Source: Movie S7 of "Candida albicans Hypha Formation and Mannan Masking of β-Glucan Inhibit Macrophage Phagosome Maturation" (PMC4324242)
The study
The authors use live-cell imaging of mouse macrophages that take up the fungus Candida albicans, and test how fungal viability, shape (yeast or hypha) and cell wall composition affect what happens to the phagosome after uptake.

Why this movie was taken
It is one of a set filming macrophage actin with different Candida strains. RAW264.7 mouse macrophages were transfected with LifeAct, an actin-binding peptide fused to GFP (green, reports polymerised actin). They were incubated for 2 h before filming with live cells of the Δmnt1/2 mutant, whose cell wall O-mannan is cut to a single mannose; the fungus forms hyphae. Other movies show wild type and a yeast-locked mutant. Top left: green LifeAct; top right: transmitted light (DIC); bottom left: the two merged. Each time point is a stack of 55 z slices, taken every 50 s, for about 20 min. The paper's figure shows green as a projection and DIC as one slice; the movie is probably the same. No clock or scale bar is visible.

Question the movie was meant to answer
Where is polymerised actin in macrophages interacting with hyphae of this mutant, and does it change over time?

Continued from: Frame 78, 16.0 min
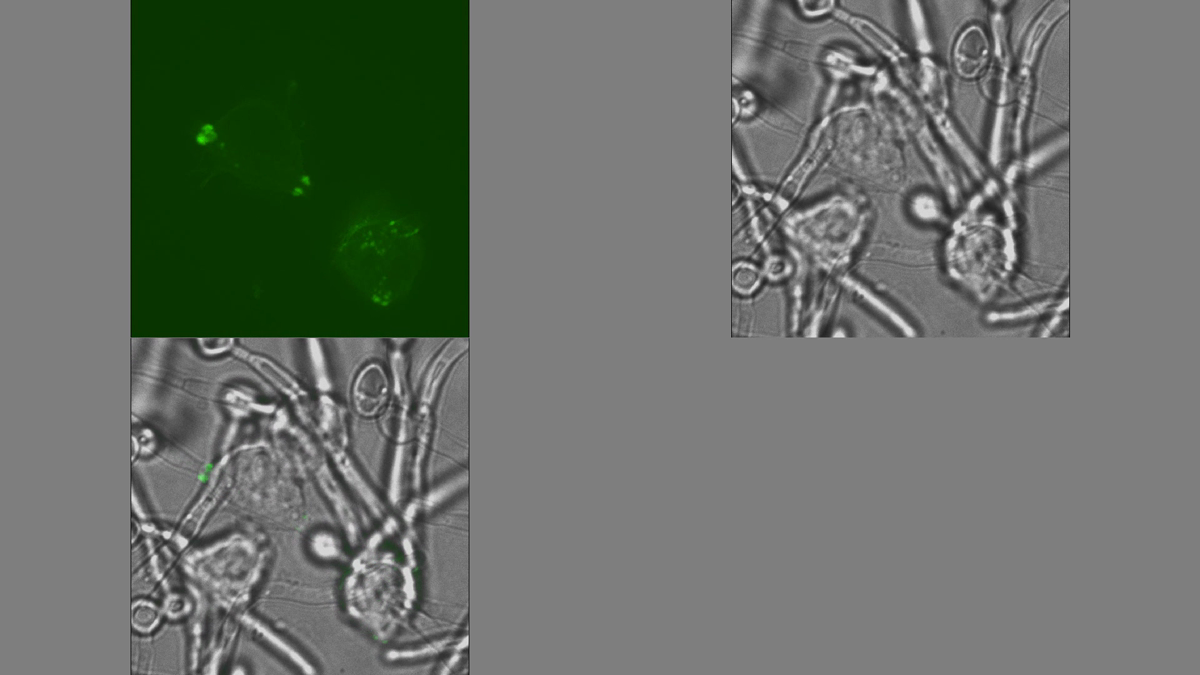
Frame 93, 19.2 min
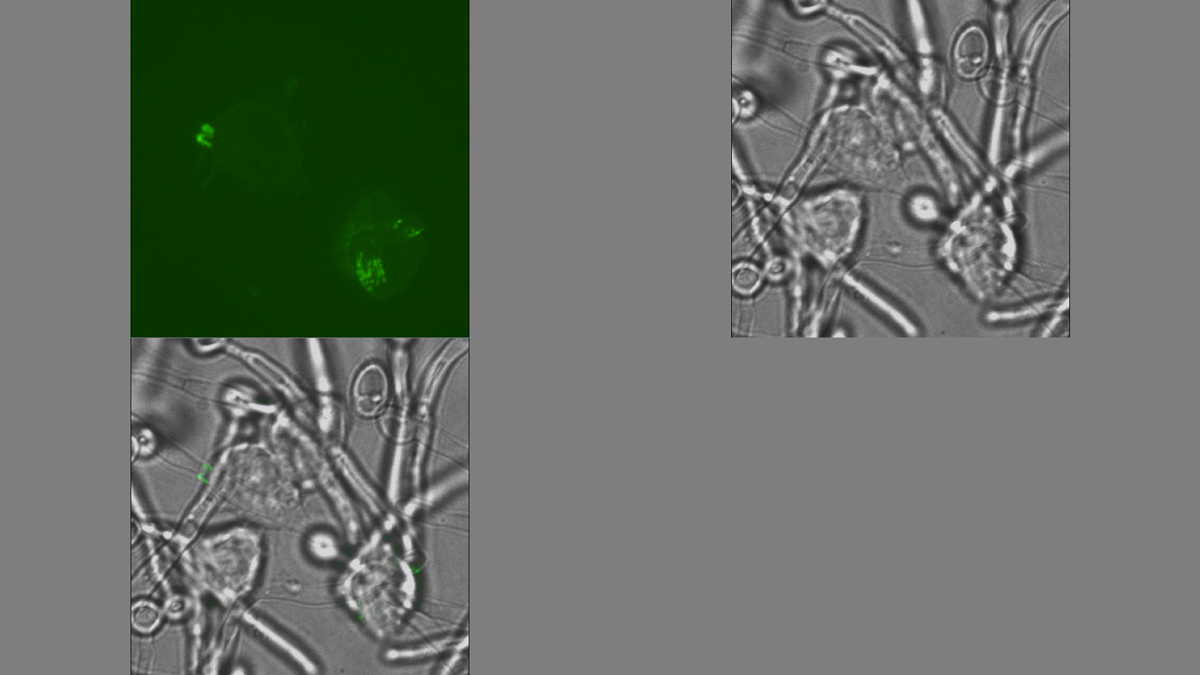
The upper macrophage drops one of its two actin cuffs while keeping the other, so each contact is controlled locally. The pair opposite the entry site is partly lost at 17.1 min, a trace at 18.1 min and then gone, correcting my view of both as maintained. The entry cuff stays, opening into a bracket whose arms flank the hypha, so bleaching or cell-wide actin loss is unlikely. The lost cuff more likely reflects ended nucleation than closure, because the thin hypha still appears to cross that margin; the membrane itself is not visible.

The lower macrophage opens a new site: a ring of puncta appears at 17.1 min on a lobe pushed out at the end opposite its withdrawn tip, among crossing hyphae, then dims while the lobe stays. This could be a new phagocytic cup or a podosome cluster. In the upper tube, LifeAct clusters thin out from the inside until only the outer end remains marked, again an apparent outward shift. As the tapered-tip cap disappears, paired punctate lines outline the deeper tube, then give way to a shorter, denser striped band, probably renewed polymerisation around the enclosed hypha.

Over the movie, actin therefore gathers at hyphal entry sites and along internal tubes, combining one persistent cuff with recurrent transient bands, without visible cup closure. Whether reduced O-mannan matters requires the wild-type comparison.

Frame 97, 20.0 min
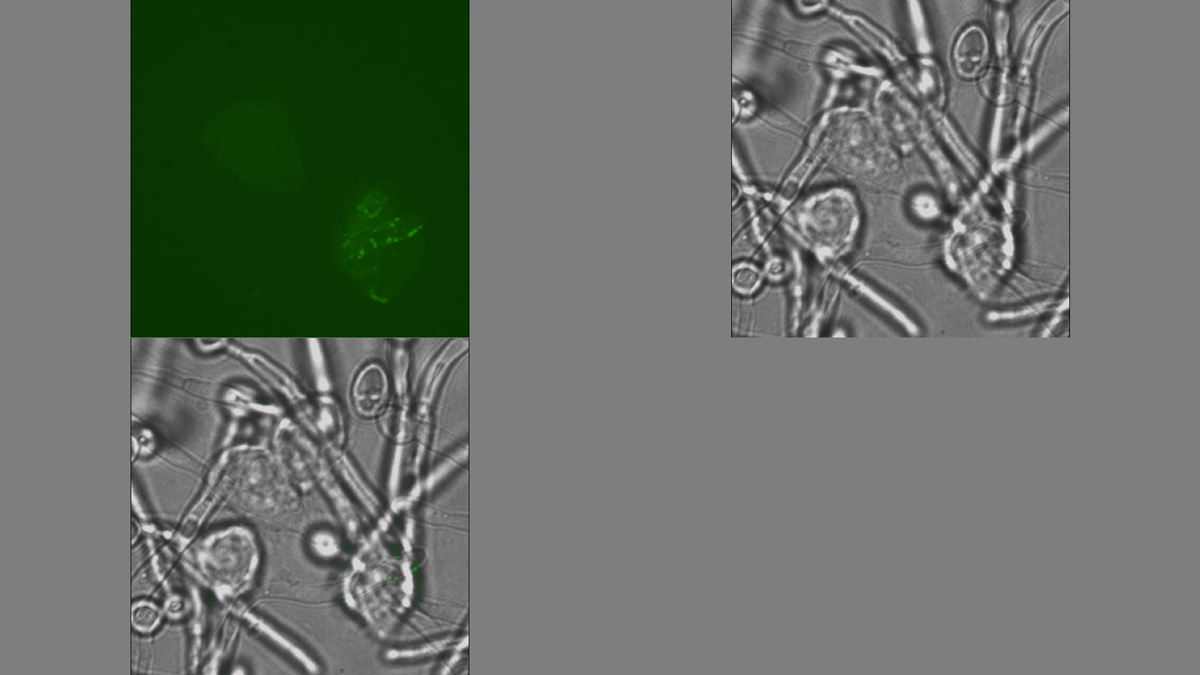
The upper macrophage now dismantles its last actin cuff: the bracket at the hyphal entry site vanishes within one sampling interval, leaving only diffuse LifeAct through the cell body. The cuff I called persistent was therefore long-lived, seen for about ten minutes, but not permanent. Diffuse LifeAct rises in the upper cell as the cuff goes, while it stays level in the neighbour, as expected if the cuff's filaments depolymerised and released LifeAct into the cytosol. That rise, and the bright actin still present in the neighbouring cell, argue against bleaching or a focus shift. The hypha still meets the cell margin, so this could mean closure or an abandoned attempt, and this last stack cannot show whether the cuff would re-form.

The lower macrophage instead spreads its assembly over more sites. The dense deep band breaks up into scattered puncta as a thin cap returns at the tapered tip, again compatible with outward movement. Paired punctate lines relight along much of the upper tube, and the ring of puncta on the cell's new lobe, which had faded, relights at about the same place, perhaps around another hypha. So many sites at once weaken my idea that tubes compete for limited actin.

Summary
Macrophages engulf fungi by polymerising actin beneath membrane that wraps the target, and a hypha too long to enclose may stall this process. After 2 h of contact, two LifeAct-expressing macrophages concentrated actin where hyphae met their margins and along internal tube-like outlines, probably membrane around hyphae (0.0–3.1 min). The actin was rarely static. Bands appeared, shifted and vanished between stacks while the tubes stayed in place, so filaments were probably assembled and dismantled locally and repeatedly.

The lower macrophage reassembled actin along its upper tube, deeper tube and tapered tip throughout, with apparent movement both inward and outward. It also withdrew the tapered tip by about a third of its width and, by 17.1 min, pushed out a lobe at the other end bearing a ring of puncta. The upper macrophage carried travelling-looking bands until about 12 min. By 13 min it held mainly two marginal cuffs, probably where one thin hypha enters and leaves. One was gone by 19.2 min and the other by 20.0 min, leaving diffuse LifeAct. Cup closure was never visible, and whether the lower cell drew its hypha inward is unresolved.

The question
Partly answered. Polymerised actin lies in caps or cuffs at hyphal entry sites and as sleeves, bands and puncta along internal tubes, and it clearly changes over time. The bands at 0.0 and 4.2 min occupy different stretches of the same axes. At 7.1 min the upper cell has a dim sleeve and a compact band. At 16.0 min it retains mainly marginal cuffs, which are gone at 20.0 min while the lower cell's actin remains bright. Between successive stacks the brightest 1.5% of the field overlaps by only 0.24 on average (shared area over combined area), and by about 0.6–0.8 while the upper cell holds its two cuffs. In the companion wild-type movie of the set, also two cells, the same measure gives 0.69, and several cuffs stay in place for tens of minutes; wild-type cuffs lasting at least 90 min are reported elsewhere (PMC5897098). Actin here is therefore much less settled than in that wild-type field, but two cells per strain cannot show that the mannan defect is the cause. The overlay of a probable projection on one DIC slice leaves wrapping, and open versus sealed compartments, unproven. The movie holds 21 stacks, which at 50 s span about 17 min, so the times given here may run up to a fifth too long.

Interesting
First, the lower macrophage's upper tube switched between its outer end and its middle at almost every stack from about 3 to 7 min, then less regularly. This could be a travelling wave, as described for macrophages spreading on flat targets (PMC12111861), or local re-firing. Recurrence is fairly certain, but the period and direction are not, because the switching is as fast as the sampling can show. Imaging every 5 s with a membrane marker, with and without the Arp2/3 inhibitor CK-666, would test this.

Second, the upper macrophage's entry cuff lasted about ten minutes, then vanished within one interval as diffuse LifeAct rose in that cell. It could mark sealing or an abandoned cup. The loss is clear, since the neighbour stayed bright, but its meaning is not. An impermeant dye or antibody added before and after loss would show whether the enclosed hypha is still accessible from outside.

Third, the lower macrophage formed a ring of puncta on its new lobe at 17.1 min, which dimmed and relit at 20.0 min. This might be a new phagocytic cup or a podosome-like cluster; podosome proteins are found around *Candida* hyphae in macrophages (PMC8053999). I am unsure, as it was seen clearly only twice. Longer filming with a stained fungal wall and vinculin would separate these.

